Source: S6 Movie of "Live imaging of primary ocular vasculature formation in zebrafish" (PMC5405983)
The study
The authors use multi-photon time-lapse microscopy of living, anaesthetised transgenic zebrafish embryos to follow the first blood vessels of the eye and trace where each comes from.

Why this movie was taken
It is part of the basic description of normal development, with no experimental perturbation of the vessels. The embryo is Tg(flk1:EGFP)k7, in which endothelial cells express EGFP (shown here as white on black); pigment was suppressed with PTU or by using an albino line. It is a single panel showing the region of the right eye in rostral-lateral view, rostral to the right and dorsal up. Only selected slices of each z-stack from S5 Movie are projected, chosen to show the vessels around the eyeball, so vessels at other depths are left out. Filming starts at 1.25 days post fertilization and lasts 34 h, one stack every 35 min, 60 frames, played at 4 frames per second. The two frames seen carry no clock, scale bar or structure labels.

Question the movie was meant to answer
How does the arrangement of endothelial cells and vessels around the eyeball change over this period, and where do any new vessels come from?

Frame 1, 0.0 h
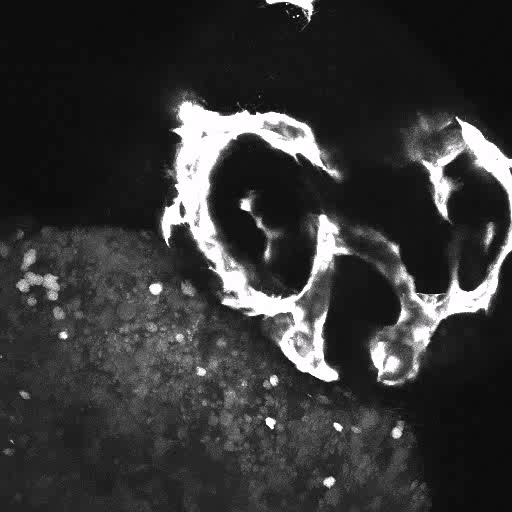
The system is the first vasculature of the embryonic eye. Endothelial cells, marked by EGFP from the flk1 (VEGF receptor) promoter, migrate, sprout and join into tubes that supply a growing eyeball. Earlier work in zebrafish showed that head vessels arise from bilateral angioblast clusters, that superficial eye vessels sprout from a vein, the primordial midbrain channel, and that the hyaloid supply behind the lens has both arterial and venous sources [PMC4406013]. The movie asks how the endothelium around the eyeball is rearranged over 34 hours, and whether new vessels sprout from existing ones or form from migrating cells.

At 1.25 days, endothelium already encloses much of the unlabelled eye region, thickest caudally and dorsally, where it is probably the midbrain channel. In these slices the ring is open on its rostral-dorsal side, where the dorsal arm tapers to a tip, although the companion full-depth movie (S5) shows a more superficial vessel already continuing rostrally above the gap. Pointed projections on the outer caudal edge suggest active sprouting. A thin, branched strand lies inside the ring; in full depth, endothelium rises from the ventral trunk to just beside it, so it is probably early hyaloid endothelium entering through the optic fissure. A ventral bridging vessel runs rostrally toward a second loop, possibly around the other eye. The granular mass below is probably yolk, and its bright round cells cannot be assumed to be endothelial.

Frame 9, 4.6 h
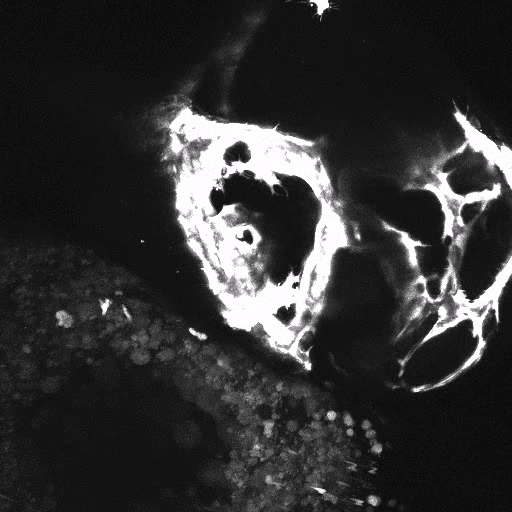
The endothelium is closing the ring around the eye and spreading across its inner face. The dorsal arm advances toward the rostral limb, leaving only a narrow slit by 2.3 h and appearing continuous with it by about 3.5 h, which fits two existing fronts meeting and probably anastomosing.

Meanwhile the thin deep strand widens into a perforated sheet. By 2.3 h its cells surround a small opening that then narrows but persists. Endothelium on the caudal side of the ring joins this patch by 4 h, and ragged projections enclosing gaps extend from the dorsal margin. In the full-depth movie, a superficial sprout descending from the dorsal margin and the strand rising from the ventral trunk converge at this opening. That position favours hyaloid endothelium spreading behind the lens, with the vein entering ventrally, over a choroidal sheet; the dorsal projections could instead be early choroidal endothelium.

The outer caudal sprout is gone by 2.3 h, probably retracted. The bridging vessel fades, through regression or departure from the chosen slices, while a new loop closes beneath the neighbouring network. Streaked cells over the yolk suggest blood flow.

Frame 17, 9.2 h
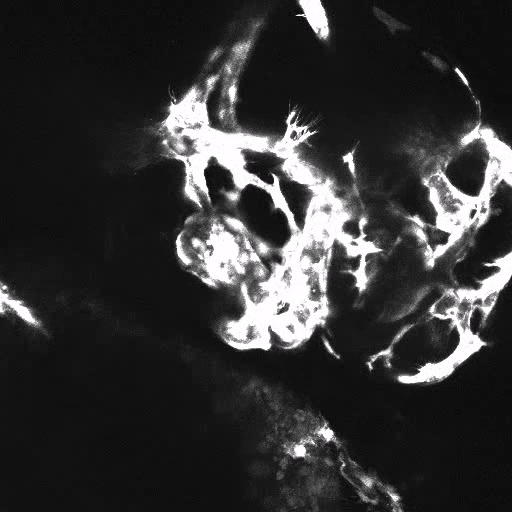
The endothelium is now dividing the ring's interior by sprouting. A process from the dorsal margin reaches inward by 5.2 h while branched, filopodia-bearing processes rise from the ventral-rostral side. They appear joined by about 7 h, and by 8.6 h a smoother strand spans dorsal to rostral endothelium. This fits tip cells meeting and anastomosing, although a lumen is not evident.

The deep opening splits in two, then disappears by 6.3 h, and the patch becomes a rounded, lobed mass in the place where the lens sits. This strengthens the reading of hyaloid endothelium beginning to cup the lens from behind. The neighbouring caudal ring thins and breaks, through remodelling or displacement from the selected slices.

Rostrally, a short outgrowth on the ring precedes branching cells with a thin dorsal extension, suggesting sprouting. The full-depth movie shows the outgrowth beside the superficial rostral vessel, near the point where a new radial vessel has joined it, so that vessel may be the parent. By 8.6 h filopodia fan from the dorsal margin, probably sensing VEGF, and a separate sprout descends from dorsal to the eye.

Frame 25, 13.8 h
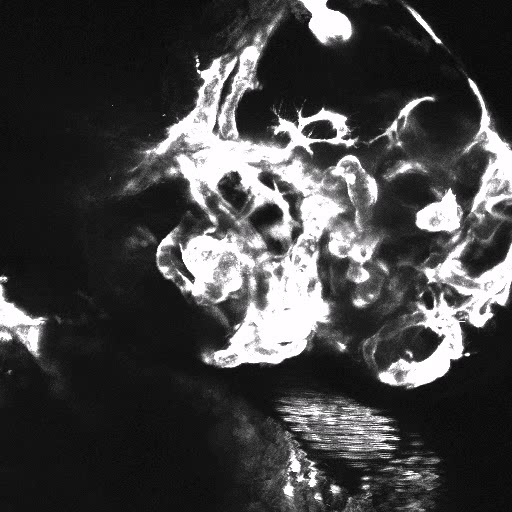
The endothelium is shifting from exploratory sprouting toward tube building. The dorsal fan of filopodia becomes a stout sprout by 9.8 h and forks by about 11 h. Its branches turn rostrally and enclose a small loop by 13.8 h, while a thin process extends toward a second sprout that emerges rostrally from about 12 h. Their facing tips suggest they will anastomose, but a join is not yet clear.

The thin rostral extension thickens, bends into a hairpin and becomes a broad tube with bright walls and a dimmer core, consistent with lumen formation. Caudally, a smooth curved vessel separates from the rounded deep mass by 13.3 h. In the full-depth movie it curves around the mass on its caudal side, so it is probably the inner circular vessel of the hyaloid system, resolving around the vessels that cup the lens. The spaces inside the ring shrink as strands cross them.

The expanding streaks between head and yolk are probably beating endocardium smeared by scanning: by 13.8 h they run almost parallel to the scan lines. The streaks seen earlier over the yolk ran obliquely, at about 20 degrees, so they still fit moving blood cells better than heart motion.

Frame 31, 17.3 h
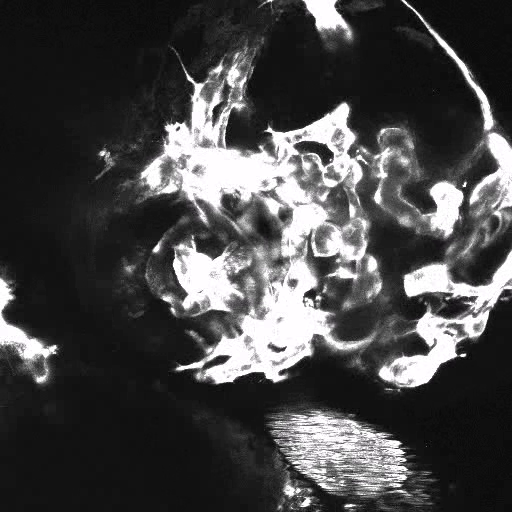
The endothelium is converting sprouts into connected, widening tubes, and the connections differ from those I anticipated. The dorsal sprout's loop joins the broad hairpin tube just below it by about 15 h. It then loses most of its filopodia and thickens into a perforated patch, as expected when tip cells anastomose and become quiescent.

The rostral sprout did not fuse with it, correcting my earlier expectation. Its fine process is lost by 15.6 h, while an endothelial cluster ventral to it extends branches. The cluster looks isolated in these slices, but the full-depth movie shows its arms alongside a superficial rostral vessel, so it need not have migrated in alone. By 16.1 h a curved vessel appears to link the sprout and the cluster, and it then widens around a dimmer core. Along the hairpin, round bright-rimmed profiles multiply, probably inflating lumens or tubes seen end-on; perfusion is not shown.

Sprouting shifts elsewhere: the ventral margin frays into caudal-pointing processes, and a long, thin process leaves the dorsal trunk by 17.3 h. A slender arc from the ventral endothelium toward the rostral network from about 15 h may be a new bridge, or one entering the chosen slices.

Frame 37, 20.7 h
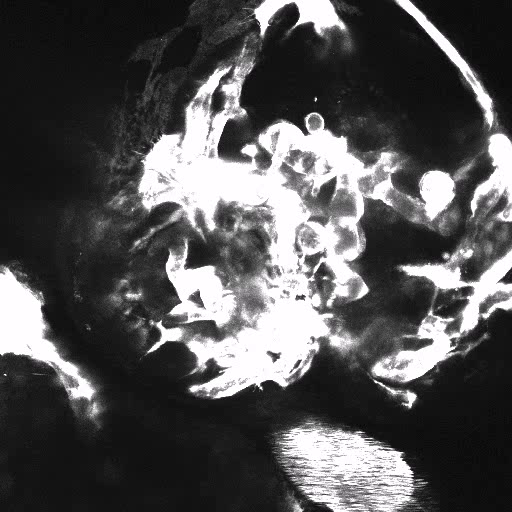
The endothelium is thickening around the eyeball while it prunes and reroutes its rostral connections. Dorsal and ventral endothelium spreads into dense mats, and bright endothelium rises from about 25% to 32% of the eye region by 19 h, probably as the choroidal plexus forms over the eye. Rostrally, the curved tube beside the hairpin loses its dorsal limb within about an hour, leaving a small round remnant that nearly vanishes by 20.2 h. The surviving limb, with the bright cluster still at its far end, appears joined to the hairpin network by 20.7 h. In another zebrafish eye vessel, flow differences between neighbouring branches help complete such pruning [PMC3795766], but flow is not visible here.

In the deep caudal mass, a gap opens by about 18.4 h, turning it into slender struts around a space. The smooth vessel beside it fades from these slices but remains in the full-depth movie, curving around the mass, so it has left the selected depth rather than regressed. Dorsally, the trunk drops its long process and approaches endothelium descending from above.

The bright-rimmed profiles swell and then become angular or shift, so some are probably unstable lumens or blebs. The slender ventral arc fades. Far caudally, an endothelial sheet advances along the yolk border, perhaps the common cardinal vein.

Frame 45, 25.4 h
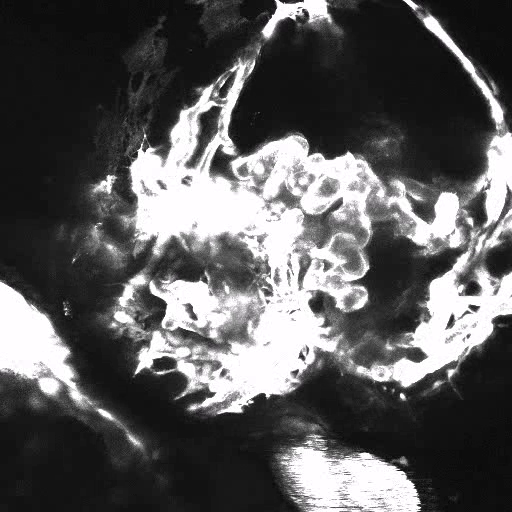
The endothelium is remodelling its lumens and splitting broad sheets into parallel channels more than adding new sprouts. Along the hairpin, neighbouring bright-rimmed chambers merge into one long swelling by 22.5 h, then constrict again into a beaded chain by 24.8 h. Probably lumens join under pressure while the walls between them keep rearranging. A small ring on the dorsal edge collapses within one interval, which suits a bleb better than a vessel.

The bright cluster at the far end of the rostral limb stays rounded until about 23.6 h, then narrows by 24.8 h but remains distinct; in the full-depth movie it sits against a superficial vessel, so it may be part of a connection seen incompletely here. The limb nears the rostral trunk without a clear join. The trunk withdraws its long caudal process by 21.3 h, although the deep structures also shift at that step, sends out short ones, then opens gaps by 24.8 h. Similar openings divide the dorsal trunk, and ventral-caudal processes close around small spaces, consistent with anastomosis. The yolk-border front keeps advancing; in full depth it is the edge of a broad cell sheet over the yolk, supporting the common cardinal vein reading.

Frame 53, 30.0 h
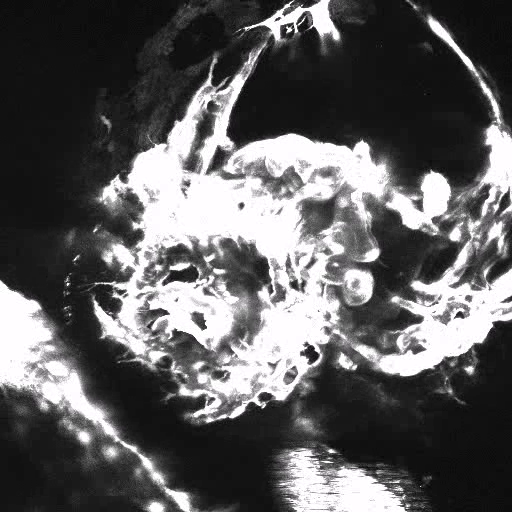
The endothelium is consolidating lumens rostrally while it encircles the deep caudal mass with a new plexus. Along the hairpin, the beaded chambers broaden and lose partitions, so that by about 29 h they form a smoother channel, probably as neighbouring lumens connect. The terminal chamber instead rounds up and by 29.4 h shows a bright core inside a rim, perhaps a tube seen end-on or an enclosed cell.

Around the deep mass, caudal cells extend radial processes from about 27 h and join into an arc, and the ventral sheet becomes a mesh with round gaps. This fits sprouting and anastomosis, though pillars splitting a sheet could also make such gaps. In the full-depth movie the mass lies within the superficial annular vessel, as hyaloid vessels behind the lens should, while the mesh spreads beyond it over the eyeball, so the mesh is probably the choroidal plexus. Its bright area is nearly level from 27.7 h, so reorganisation now outweighs spread. The rostral trunk resolves into many strands with tips pointing caudally, and the ventral bridge reappears as a thick band, reviving the reading I had weakened.

The rounded cluster stands clear of the rostral limb from 25.9 h. Dorsally, the junction sprouts into a perforated mesh, and the yolk-border front keeps extending.

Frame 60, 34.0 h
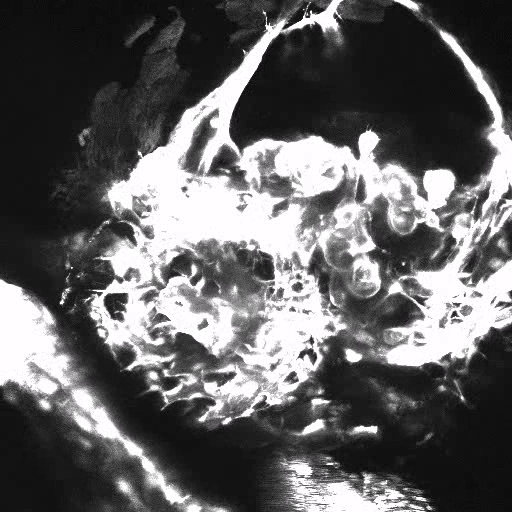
The endothelium ends the movie still inflating and reshaping lumens, while the plexus over the eyeball reorganises. The rostral limb, a solid-looking strand at 30.0 h, swells from about 31 h into a bright-rimmed chamber, suggesting lumen expansion. The hairpin becomes lobed again, so the smoother channel I described was not stable; its terminal chamber enlarges around a persistent core.

A pointed hairpin process extends toward the rostral trunk, whose facing tip swells by 32.8 h. Only fragments remain between them at 34.0 h, so this was probably a failed or transient contact. The trunk thins into fine struts, and the ventral bridge fades again, leaving its continuity uncertain.

Dorsally, the trunk loses its side process and runs into the endothelium above as a smooth vessel with short filopodia. The perforated mesh seems to compact in these slices, but the full-depth movie shows it still spreading beside this vessel, so the region as a whole is not yet mature. Caudally, the plexus around the deep mass opens into larger meshes, and new endothelial segments appear between eye and heart, possibly arch vessels. Overall, the visible additions favour sprouting and remodelling of existing endothelium, although omitted depths could hide migrating contributors.

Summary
The system is EGFP-marked endothelium building the eye's first blood supply by sprouting, joining, forming lumens and pruning. At 0 h it forms a ring, incomplete in these slices, whose rostral-dorsal gap appears closed by about 3.5 h. A deep strand grows into a lobed mass and then struts, probably hyaloid vessels behind the lens. By 9.2 h strands cross the ring, filopodia fan from its dorsal margin, and branching cells extend rostrally. From about 11 to 17 h the sprouts form loops and a hairpin whose bright walls and dimmer cores suggest lumens. Some links are temporary: a curved connection to the rostral sprout loses its dorsal limb by about 18 h. Dorsal and ventral mats then thicken, and from about 27 h a mesh surrounds the deep mass, probably the choroidal plexus. Bright endothelium rises from about 14% to 38% of the eye region, nearly all of this by 28 h; later change is mainly rearrangement. Rostral chambers merge and divide throughout. Dorsally, the trunk joins endothelium above by 25.4 h, while a mesh outside these slices keeps spreading. Perfusion of the eye vessels is never shown.

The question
This movie answers the question partly. It shows the arrangement changing clearly: a ring with an almost empty interior in these slices (0.0 h) becomes a branched network (9.2 h), then lobed, lumen-like chambers (17.3 h), and finally a dense plexus over the eyeball around a hyaloid core (34.0 h). The origins are less certain. Several additions visibly extend from existing endothelium, notably the dorsal filopodial sprout between 8.6 and 13.8 h and the caudal processes after 27 h, which favours sprouting. The full-depth movie of the same embryo (S5) shows that omitted superficial vessels lie beside the early rostral outgrowth and the seemingly isolated rostral cluster, which weakens a separate migratory origin. No cell was tracked. Lineage marking elsewhere traced superficial eye vessels to the primordial midbrain channel and hyaloid vessels to both arterial and venous sources [PMC4406013], but this movie cannot assign the choroidal plexus a source.

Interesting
1. The hairpin endothelium forms bright-rimmed chambers that swell, merge and divide (17.3 to 34.0 h). These may be unstable lumens or pressure-driven blebs, or swelling from prolonged anaesthesia and imaging. I am moderately confident in the dynamics, but not in the cause. Dye angiography, a membrane marker and unimaged siblings would test this.

2. The curved rostral vessel appears to link to a sprout at about 16 h, then loses that limb and seems to join the hairpin instead by 20.7 h. This could be pruning, though a change of depth could mimic it. Confidence is low to moderate. Elsewhere in the zebrafish eye, flow differences between branches help complete pruning [PMC3795766], yet superficial vessels form in the correct pattern without a heartbeat [PMC4406013]. Full stacks with nuclear tracking, with and without a tnnt2a morpholino, would separate forming the link from losing it.

3. Faint, broad, plate-like cells appear dorsal-caudal to the eye from about 17 h and are clearer at 34.0 h. They do not look like vessels and may be non-endothelial cells with weak transgene expression, or autofluorescence. The appearance is fairly clear, but the identity is a guess. Spectral imaging of non-transgenic siblings and muscle or skin markers would identify them.

